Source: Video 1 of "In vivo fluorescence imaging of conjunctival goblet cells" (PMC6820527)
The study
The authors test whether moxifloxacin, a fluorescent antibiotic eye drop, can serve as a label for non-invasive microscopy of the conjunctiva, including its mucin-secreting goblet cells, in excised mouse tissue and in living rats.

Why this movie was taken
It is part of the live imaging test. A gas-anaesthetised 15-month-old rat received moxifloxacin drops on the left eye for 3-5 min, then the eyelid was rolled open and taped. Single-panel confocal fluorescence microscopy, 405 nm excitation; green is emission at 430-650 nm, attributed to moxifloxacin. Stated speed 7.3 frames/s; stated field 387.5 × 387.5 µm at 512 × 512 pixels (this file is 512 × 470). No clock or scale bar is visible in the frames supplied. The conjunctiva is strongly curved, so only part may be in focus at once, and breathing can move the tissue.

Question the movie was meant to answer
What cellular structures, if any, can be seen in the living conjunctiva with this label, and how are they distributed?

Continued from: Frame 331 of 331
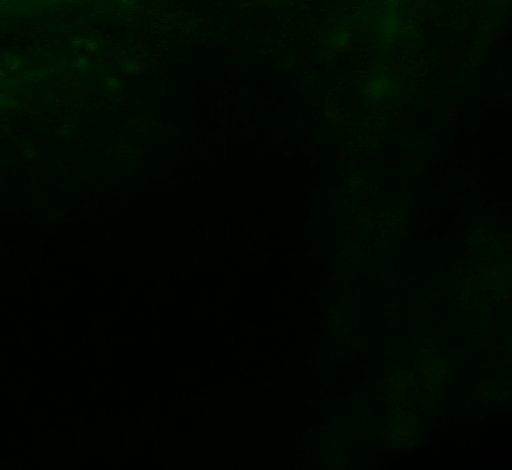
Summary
The conjunctival mucosa combines a barrier epithelium with goblet cells that secrete lubricating mucin. Moxifloxacin in living tissue fills a diffuse background, concentrates in some cells and leaves rounded gaps poor in drug. From 0 to about 11 s, labelled cells lie singly on a broad surface and crowd a fibre-bearing, probably folded band. Between about 8 and 16 s the tissue is carried across further ridges, most likely by stage steering, and rests out of focus until about 20.5 s. Focus then returns unevenly. By 26-28 s, wavy fibres, probably collagen, appear with many single and clustered cells and a straight strand. From about 34 to 41 s the tissue slides again in steps, then rests mostly blurred until 45 s. Two rhythms run through this. A small rocking about every 0.75 s, some 80 a minute, fits breathing under gas anaesthesia (50-90 a minute in rats under isoflurane, PMC11979124). Larger out-and-back swings begin near 7, 14, 21, 27.5, 34.5 and 41.5 s, each lasting about 1.5 s with roughly 8-13 µm of sideways movement; their cause is not shown. Cells keep their arrangement, and I see no crawling or mucin discharge, though 45 s is too short to exclude slow crawling.

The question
The movie answers this partly. Frames 65 and 201 show moxifloxacin-rich cells in living conjunctiva: single bodies about 10-14 µm wide, rings, and clusters or rosettes about 20-25 µm across, alongside drug-poor gaps and fibres. Cells are scattered between ridges and, in frame 65, crowded along the band's edges, so their distribution looks uneven. Focus limits that conclusion: frames 150 and 331 are nearly empty, yet frames 173-203 recover cells from tissue that was dark at frame 150. Density therefore cannot be measured. In other work moxifloxacin is reported to label conjunctival goblet cells, checked against mucin histology (PMC10755591), and they lie singly or in clusters, more sparsely in bulbar than in forniceal conjunctiva of rabbits (PMC10739799). Goblet cells are thus the favoured identity here, but the drug also labels many other cell types in intestine (PMC6155010), and this movie has no marker to exclude immune cells. The paper's forniceal movie shows visibly denser rings and clusters of similar form, which supports the bulbar caption without proving it.

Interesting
1. Drug-rich bodies or crescents repeatedly sit beside drug-poor gaps (frames 1, 65, 201). The pairing is clear; its meaning is not. Unlabelled mucin displacing drug-rich cytoplasm, or cells in pockets, could explain it. Depth stacks with MUC5AC, membrane and nuclear labels would distinguish these; a cholinergic secretagogue should alter mucin-filled gaps.

2. Some cells become granular shells around dark centres as focus passes through them (frames 50, 203). Drug held in acidic vesicles around a nucleus is plausible, since moxifloxacin collects in acidic secretory granules and probable lysosomes in intestine (PMC6155010); I have moderate-to-low confidence. It could mark secretory or immune cells. CD45 and MUC5AC staining, a lysosome dye, and blocking vesicle acidification before dosing would test it.

3. A straight strand has a bright interior with dark edges in frames 201, 217 and 265, but a dark interior during the swings (frames 208, 256 and 312), with brighter edges clearest in the last two. The contrast reverses with depth within about a second and back again, which suggests a light-bending hair somewhat more than a vessel; confidence is low. Rinsing, reflectance imaging and intravenous fluorescent dextran would separate them.

